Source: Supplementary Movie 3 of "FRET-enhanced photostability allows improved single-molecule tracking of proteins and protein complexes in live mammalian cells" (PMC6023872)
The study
The authors pair a photo-modulatable donor fluorophore with a nearby acceptor dye, JF646, so that FRET can occur between them, and test what this does to tracking of single proteins and complexes.

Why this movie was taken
It is the live-cell test on one protein. Mouse embryonic stem cells carry the chromatin remodeler CHD4, a nuclear protein, tagged at its C-terminus with mEos3.2-HaloTag; the HaloTag is labelled with JF646. Weak 405 nm light photo-converts a few mEos3.2 molecules at a time. Bright spots are donor (mEos3.2) emission from single molecules; JF646 itself is not shown. Oblique-angle illumination, one 2D plane, Trolox in the medium. The 500 ms exposure blurs fast-diffusing molecules, so slower, presumably chromatin-bound ones appear as spots. Single grey panel; cyan numbers and lines are overlays, probably tracks (not explained in the paper). Time resolution 500 ms, playback 10 frames per second; many file frames are duplicates. No clock or scale bar visible.

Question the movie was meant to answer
Can individual CHD4 molecules be detected and followed in live cells, for how long, and how does each one move?

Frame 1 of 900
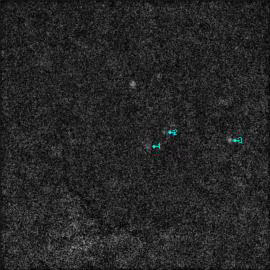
CHD4 is the ATP-driven motor of the NuRD complex, which in other work slides nucleosomes and, through partner deacetylases, tunes gene expression in mouse embryonic stem cells. A CHD4 molecule is thought to alternate between diffusing through the nucleoplasm and docking on chromatin, where it can only jiggle along with the chromatin fibre. The experiment asks how long single molecules can be followed and how each one moves. Each CHD4 carries mEos3.2, and weak 405 nm light converts only a few copies at a time, so nearly all of the CHD4 pool remains invisible here.

At this moment a handful of molecules seem to be lit and slow enough to hold a compact spot through a 500 ms exposure. The clearest is a round, unnumbered spot, with a much fainter possible one beside it; of the three numbered positions, 3 has a visible spot next to its label, while 1 and 2 barely rise above noise. Such compactness fits chromatin-bound CHD4, but a single frame cannot show binding or movement. The diffuse haze toward one edge could be fast or out-of-focus molecules, or cell autofluorescence. No nuclear boundary is visible, so I cannot place these molecules within the nucleus.

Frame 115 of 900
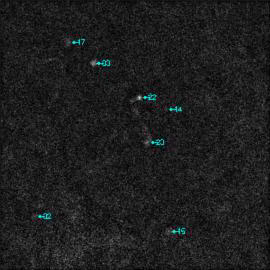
One CHD4 molecule, track 22, stays lit and compact through about 27 s of 500 ms exposures, so a single copy can be followed for tens of seconds. It does not sit still. Within 3 s of lighting up it travels just over three spot widths, holds its new site for about 9 s, then returns about two spot widths in 1.5 s and creeps further back, ending within a spot width of where it began. Tracks 23 and 32 stay within about a spot width and fixed cell structures shift far less, so stage drift or movement of the whole cell is unlikely. CHD4 22 may ride a mobile chromatin segment or rebind between nearby sites; local nuclear deformation is also possible. Its emission falls to about half near the end.

Molecule 33 lights up within about two exposures and then holds its site, as expected when one CHD4 copy is photo-converted while docked on chromatin. Molecule 1 fades, and within a few seconds 23 is labelled at the same site, so one copy may have blinked or a second may have docked there. Much brighter unnumbered molecules mostly last a single exposure: they bleach, blink or leave almost at once. The faint streak now beside 22 could be a moving neighbour.

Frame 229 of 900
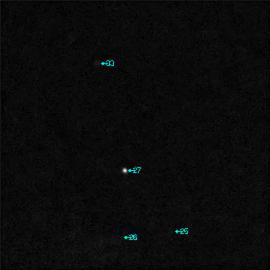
CHD4 33 stays docked through the whole interval, about 28 s within roughly one spot width, as expected of a copy held on chromatin. Molecules 23 and 32, though faint, also keep their sites; 23 is lost near the end. CHD4 22 behaves differently: its emission falls to about a third and it drifts some two spot widths back toward the site it had held earlier, with its label dropping out for an exposure or two, before it is lost about 5 s before the end. Because 33 keeps its brightness over the background, the dimming of 22 is real; it may be leaving the focal plane, or losing more energy to JF646.

Molecule 21 gives the clearest sign of blinking: at one site beside 33 it flashes in four separate exposures within 9 s, dark in between. Other work finds that a single mEos3.2 goes dark about three times before it bleaches [PMC7536177], so repeated flashes fit one blinking CHD4, although successive copies remain possible. Near 17 and 15, new tracks 29 and 25 open at almost the same sites.

Many other bright molecules last a single exposure. Molecule 27 has now been lit for three exposures and has just doubled in brightness. Perhaps such molecules lack active JF646, so mEos3.2 keeps its full emission; this is a guess. The apparent fading of 33 beside them is display rescaling.

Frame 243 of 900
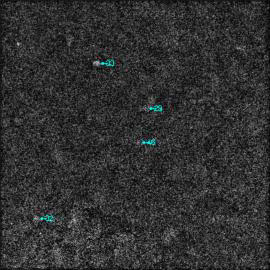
CHD4 33 stays docked while others light and vanish around it. It is visible in all eight exposures of this short interval without appreciable movement and has now held one site for about 39 s, consistent with stable chromatin binding. Its spot looks strong whenever no bright molecule dominates the display, confirming display rescaling as the cause of its apparent fading. Track 32 also holds its site, although the spot is barely above noise and its label comes and goes.

A faint molecule with a hard-to-read number lights up within about a spot width of where 22 was last seen, roughly 6 s after 22 was lost. It was visible before its label appeared, so the tracking misses some lit moments and gaps need not mean unbinding. It could be CHD4 22 back from a dark state, or another copy using the same stretch of chromatin.

Bright CHD4 27 goes dark after about 2.5 s in all. In its last exposure a much dimmer, elongated spot lies about one spot width away, perhaps 27 moving as it bleaches partway through the exposure, or a different molecule. Track 46 opens here, barely above noise. Other unnumbered spots appear only briefly, through short-lived binding, blinking or rapid bleaching.

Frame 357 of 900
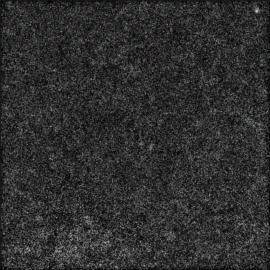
CHD4 33 finally goes dark, after about 57 s of continuous emission. For most of that time it held one site, but in its last 9 s it shifted by about one spot width, then lost its light between one 500 ms exposure and the next. Such an abrupt loss fits a single mEos3.2 bleaching or entering a dark state; CHD4 leaving chromatin into blurred diffusion would look the same.

CHD4 46 also stays put, but its emission switches. It begins just above noise, rises about threefold over a few exposures, stays bright for some 14 s and briefly outshines 33, then drops back to near its starting level without leaving the site. Because its order relative to 33 reverses, display scaling cannot explain this. A plateau with fairly sharp edges fits JF646 going temporarily dark and releasing mEos3.2 from FRET; a focus shift or a second CHD4 arriving is also possible.

A second emitter then appears beside 46, and two faint patches about two to three spot widths apart are lit together now although neither is labelled, which favours two neighbouring CHD4 copies. Another, 35, loses its label and regains it at the same site, again suggesting blinking, rebinding or missed detections. Bright unnumbered molecules mostly last one exposure.

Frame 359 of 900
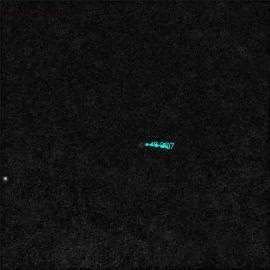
At the central site near 46, CHD4 probably stayed put while it was unlabelled. A faint spot is still visible where one of the two dim patches lay, and overlapping track labels return beside it one exposure later. This supports the suspicion that the tracking misses dim molecules, so the label gap need not mean unbinding. The labels overlap and now cover the second patch. Since both patches were lit together a moment ago, two neighbouring CHD4 copies remain likelier than one molecule split between tracks, but this exposure alone cannot show it.

Elsewhere, a much brighter CHD4 molecule lights up near the opposite edge from the previous isolated one, which is no longer discernible. They are too far apart for this to look like one docked molecule moving, so separate photo-conversion or blinking events are more likely. The new molecule's compactness suggests slow motion, but one exposure cannot establish binding. The accompanying loss of haze and dimming of the central spots is probably display rescaling.

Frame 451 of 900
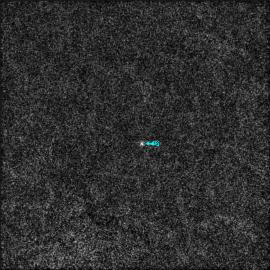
CHD4 46 holds its site through almost every exposure of this interval, another 23 s or so, and has now stayed within about one spot width for some 52 s, as expected if docked on chromatin. Its emission is mostly low but jumps for single exposures, about threefold once midway and more modestly now, while the background hardly changes; brief loss of energy transfer to JF646, partial blinking or focus could do this. A further track, probably 38, is labelled beside it for a few exposures, keeping two neighbouring CHD4 copies likely.

Two sites seen earlier light up again. CHD4 41 appears within about a spot width of where 33 vanished, after roughly 14 s of darkness, and is followed on and off for about 12 s. Tracks 40 and then 43 open close to the old site of 32. Track 50 continues at the site of 35. One CHD4 molecule emerging from a dark state, or new copies docking at the same stretch of chromatin, would look alike, so the earlier loss of 33 need not have been bleaching or release.

Bright unnumbered molecules still flash for an exposure or so. Now only 46 is clearly detectable.

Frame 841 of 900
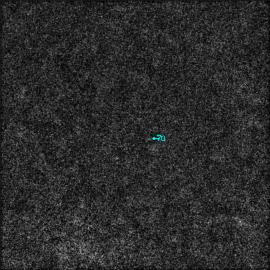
CHD4 46 did not move away before it was lost. It stayed at its site for about 18 s more, some 70 s in all, flared for one exposure near the end, then faded out. Its site relights in spells as tracks 51, 55, 62 and 65 for a further 50 s, so either one molecule keeps returning from a dark state or CHD4 copies keep docking there. Track 67 and now 70 lie about two spot widths from that site, perhaps another copy on nearby chromatin.

The main newcomer is CHD4 72, which lights up within about a spot width of where 33 and 41 had been. It is then followed almost continuously for about 50 s, although it is dim and unlabelled in this last exposure. Unlike 33 it creeps steadily, by a little over two spot widths in one direction, while fixed cell structures and track 65 shift by about a quarter of a spot width. It may be docked on a chromatin segment that is itself moving.

Bright single-exposure flashes continue but are about a quarter as frequent as early in the recording, as expected if the pool of convertible CHD4 is running down or fewer are being converted. The faint haze toward one edge keeps the same outline, so it is probably autofluorescence or out-of-focus cell material, not diffusing CHD4.

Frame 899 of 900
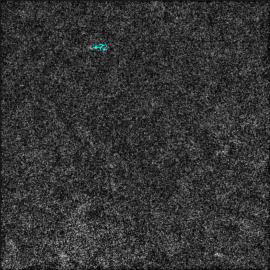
CHD4 72 is still there and remains confined until the recording closes, as expected of a copy docked on chromatin. Its faint emission is labelled in most exposures of this last 14 s, moving about half a spot width, and it has now been followed on and off for about 65 s; its true stay is cut off by the end of the movie. Over that whole time it has crept between two and three spot widths, more than localisation error explains. Its emission has weakened, through focus, energy transfer to JF646 or partial blinking, but acceptor emission is not shown.

Other CHD4 copies are briefer. Track 70 lasts about 3 s into this interval, and 73 is labelled a few times, far from 72. One exposure shows an irregular scatter of bright spots close to the old site of 35 and 50, perhaps a molecule moving while the shutter was open or several lit at once; it is gone in the next exposure.

Overall, single CHD4 molecules can be followed for tens of seconds, up to about a minute, mostly confined. CHD4 22 moves fastest and 72 creeps furthest in one direction. Later tracking of NuRD found chromatin residence of a minute or more, with bleaching ending most tracks first [PMC10643137], so loss of light here need not mark CHD4 leaving chromatin.

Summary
CHD4, NuRD's nucleosome-sliding motor, is thought to alternate between nucleoplasmic diffusion and chromatin docking. Weak 405 nm conversion lights only a few copies, and 500 ms exposures favour slow ones. Every second file frame is a new exposure, so the 900 frames span about 225 s.

CHD4 22 was followed for about 50 s: it moved over three spot widths out and most of the way back by frame 61, then dimmed and was lost near frame 211. CHD4 33 lit abruptly near frame 87, held its site for about 57 s and went dark in one step near frame 313. CHD4 46 stayed put for about 70 s (frames 243 to 523), with a threefold brighter spell between about frames 275 and 329. CHD4 72 was followed from about frame 640 to the end, roughly 65 s, creeping between two and three spot widths. Much brighter molecules, such as 27 at frame 229, lasted an exposure or a few. Several sites relit after dark periods. The confined molecules fit chromatin docking, but their disappearance could mean bleaching, blinking, loss of focus or unbinding.

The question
The movie largely answers it. Individual CHD4 spots can be detected in live cells, and the abrupt onset and single-step loss of 33, and the on-off flashing of 21 (frames 175 to 193), fit single fluorophores. The best can be followed for 50 to 70 s (22, 33, 46, 72), though most bright ones last one exposure. Most stay within about a spot width; 22 moves out and back, and 72 creeps. Later work from CHD4 and other NuRD subunits reports residence of a minute or more, longer than the dye usually lasts [PMC10643137]. Fast molecules are blurred away, there is no scale bar, and missing labels and blinking make track ends uncertain. This movie has no donor-only CHD4 comparison. In the paper's coverslip movies, spots with JF646 stay lit for about three to four exposures on average against two for mEos3.2 alone, which fits FRET lengthening tracking but is not a test on CHD4.

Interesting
First, CHD4 22 moved out and back within seconds, and 72 crept steadily one way for about 50 s, while neighbours and fixed cell structures hardly moved. Each may ride a mobile chromatin segment; 22 may also hop between sites. I am fairly sure of both movements, but not of their cause. Tracking CHD4 alongside a labelled genomic locus or histone H2B would test this.

Second, the same sites relight: 33, 41, 49, 52 and 72 within about a spot width of one another, 35, 50 and 59 at another site over some 100 s, and 51, 55, 62 and 65 where 46 had been. One molecule may keep blinking, since mEos3.2 goes dark about three times on average [PMC7536177], or successive CHD4 copies may dock at shared chromatin sites. I am sure of the recurrence, but my confidence in either cause is low. Measuring recurrence in fixed cells, then in live cells with a CHD4 mutant that binds chromatin weakly, would separate these.

Third, 46 switched about threefold in brightness and back without leaving its site, and most long-lived molecules are dimmer than the brief flashes, 22 at first being the exception. JF646 may have gone dark and released the donor, or 46 may have shifted in depth or been joined by another copy. I am sure of the change, but not of its cause. Simultaneous donor and acceptor imaging with 3D localisation would distinguish these.

